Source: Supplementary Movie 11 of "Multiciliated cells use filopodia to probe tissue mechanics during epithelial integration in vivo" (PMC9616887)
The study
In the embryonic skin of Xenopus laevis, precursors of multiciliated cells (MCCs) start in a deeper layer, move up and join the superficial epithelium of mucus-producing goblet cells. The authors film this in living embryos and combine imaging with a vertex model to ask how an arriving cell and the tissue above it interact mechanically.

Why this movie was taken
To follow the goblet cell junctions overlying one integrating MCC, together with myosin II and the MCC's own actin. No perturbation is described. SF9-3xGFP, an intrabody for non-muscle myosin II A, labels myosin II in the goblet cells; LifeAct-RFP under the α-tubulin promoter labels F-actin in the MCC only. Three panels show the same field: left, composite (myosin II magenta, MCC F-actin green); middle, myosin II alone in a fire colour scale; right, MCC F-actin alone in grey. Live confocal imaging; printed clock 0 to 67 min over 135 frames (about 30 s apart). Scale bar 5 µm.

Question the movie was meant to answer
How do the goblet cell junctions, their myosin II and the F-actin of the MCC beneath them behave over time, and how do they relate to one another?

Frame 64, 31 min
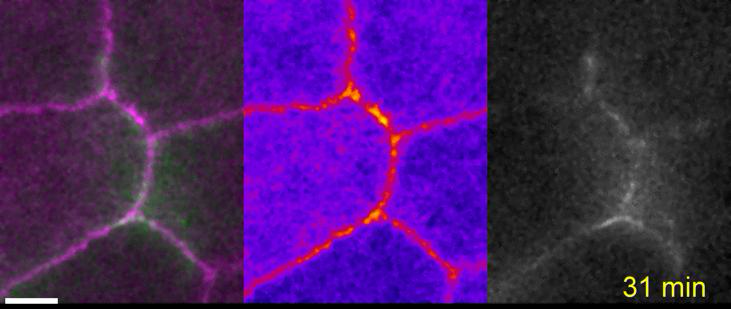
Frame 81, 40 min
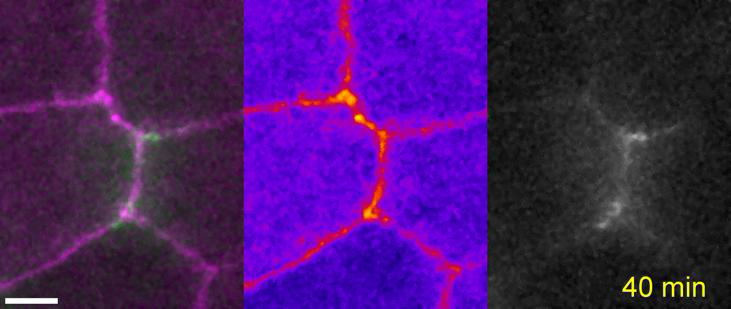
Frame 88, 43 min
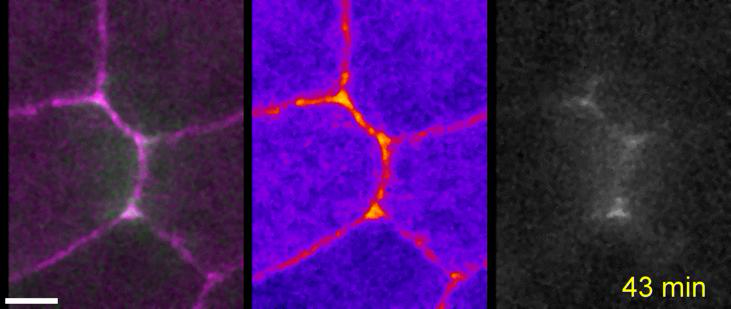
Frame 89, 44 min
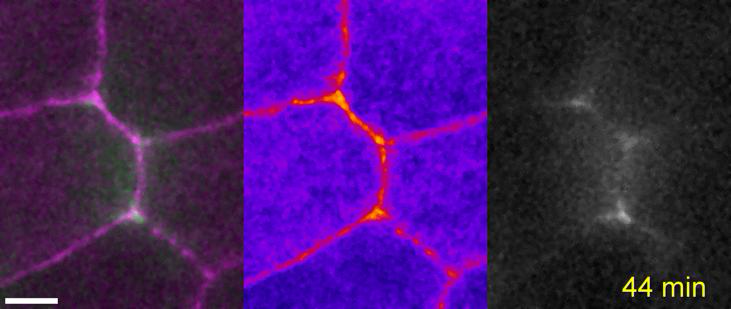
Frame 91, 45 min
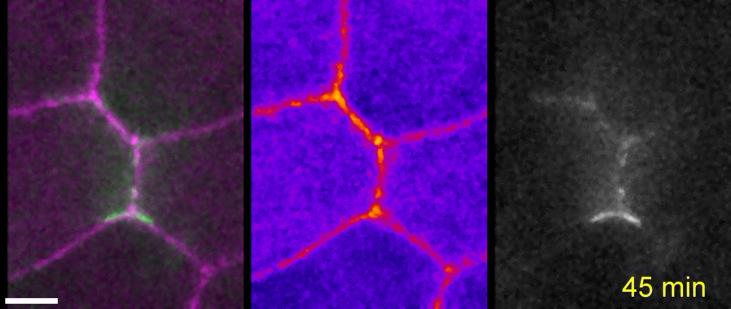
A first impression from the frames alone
Goblet medial myosin II is lower above the diffuse MCC F-actin, and the low side switches when the MCC shifts. Around 28–36 min the diffuse MCC F-actin lies mainly under the goblet cell across the lower junction, and that cell has the lower apical myosin II while the opposite cell is speckled. From about 50 min the diffuse F-actin lies under the cell bordering both central junctions. That cell's myosin II is then the lower one, with the dimmest area next to the junctions at about 58–67 min. The side switch argues against fixed differences in reporter expression. The MCC could locally thin, stretch or relax the goblet medial cortex it presses on while junctional myosin stays high, softening the site for emergence. The mechanism is inference.

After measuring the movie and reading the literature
Surface myosin dims late above one arriving cell
At one filmed site in frog embryo skin, myosin across the tops of two surface cells falls at about the time a rising ciliated cell settles beneath them, but a third surface cell barely changes when the arriving cell lies under it, and neither two other movies nor any available control shows that the arriving cell causes the fall.

First, what is missing: no uniform goblet marker, raw z-stack or perturbation is available, so the cause is untested. The evidence is one MCC and one reversal.

The first reader proposed that goblet cells have less medial myosin II wherever the MCC lies beneath them, and that the low side switches when the MCC moves. I segmented five goblet cells in all 135 frames and compared both sides of each junction.

The reversal is real. Beside the lower central junction the left cell exceeds the right by 12-13 units until about 36 min and is 13 units lower at the end; it falls from 70 to 46 while the right stays at 56-61. The fire panel agrees. Opposite changes across one thin junction exclude fixed expression and uniform bleaching. The upper cell falls too.

The link with the MCC is mixed. For it: the myosin step runs against the MCC step at 5 of 5 junctions, though only one passes a circular-shift test (0.043, uncorrected), and the right cell dips 3-5 units as it gains MCC signal. Against it: in the first 20 frames the brighter left cell has more MCC F-actin; at frames 57-73 the MCC signal beside the junction is almost equal; the right cell's large MCC gain brings almost no lasting change. So 2 of 3 cells with a large gain dim clearly. The late local anticorrelation disappears after removing smooth spatial trends, a control that may over-correct.

Timing leans against a push by visible MCC actin: the fall begins first in 2 of 2 dimming cells, with half-fall seven frames (about 3.5 min) before half-rise. But the lag peak is broad and this is one event. The upper-left cell falls with no MCC gain at that time.

It repeats in 0 of 2 usable movies, where magenta is higher over MCCs, but crosstalk and possible reporter in the MCC bias that. Side views show the MCC dome thinning the goblet layer and displacing haze of a non-myosin marker; measuring this was inconclusive and ran the other way. Junctions near the site broaden slightly, so some local defocus is possible.

The paper plots junctional myosin only; Fig. 5a shows the late dark area without comment. Patchy medial myosin with the same intrabody is known (PMC6424563).

I favour a cell-specific slow change in medial myosin (about 45%), then projection geometry (25%), then softening by the MCC (17%). None is demonstrated.

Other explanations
1. Geometry/projection, about 25%. The MCC dome displaces SF9-bearing goblet cytoplasm, so a projection loses haze. For: side views show the goblet layer thinned over the dome, also with LSR, a non-myosin marker. Methods name maximum projections for junction measurements; this movie's projection is not stated. Against: R barely dims over the MCC; LSR was not lower over the dome (max-projection on/off 1.14, lower in 17% of 78 frames, biased up by crosstalk).
2. The MCC presses on, thins or relaxes the goblet cortex (first reader), about 17%. For: L and T dim late; 5 of 5 step correlations negative; slight dip in R. Against: onset of the fall precedes MCC F-actin; early sign wrong at L|R; R nearly flat; no repeat. MCC contact not visible as F-actin could precede.
3. Medial myosin moves to junctions, about 8%. For: L|R junction 133 to 167. Against: L|T 166 to 153 and L|B 116 to 97.
4. Focus, tilt, bleaching or display, about 5%. For: the junction-width proxy rises near the site, L|R 0.25 to 0.34 and L|T 0.22 to 0.34, so slight local defocus is possible; some outer junctions fade. Against: sharp opposite steps across one junction and steady R.
5. Fixed expression differences cannot explain the reversal; they may explain why B is low.

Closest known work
Nearest: PMC9616887 (source, opened): same movie, junctional myosin accumulating after MCC contact; medial myosin not measured in what I read. PMC6424563 (opened, passages): same SF9 intrabody, medial-apical myosin patches and tension in Xenopus epithelium, no MCC beneath. PMC12274442 (opened, passages): MCC emergence, calcium and MCC apical actin; passages read do not report goblet medial myosin. Left as new: one timed, two-cell fall in goblet medial myosin during one MCC's settling. Searches showed no title or opening reporting this; a limited search of open papers.

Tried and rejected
First segmentation failed at late image edges; replaced in a check. Movies 9 and 12: first pass oversegmented, second pass positive but unsafe (Movie 12: red +3.8, blue +2.9 for green +28). LSR haze as a uniform marker: inconclusive. Whole-field focus or bleaching as sole cause: rejected, because neighbours change in opposite directions; slight local defocus is not excluded. My earlier wording that R does not dim was too strong: it dips 3-5 units.

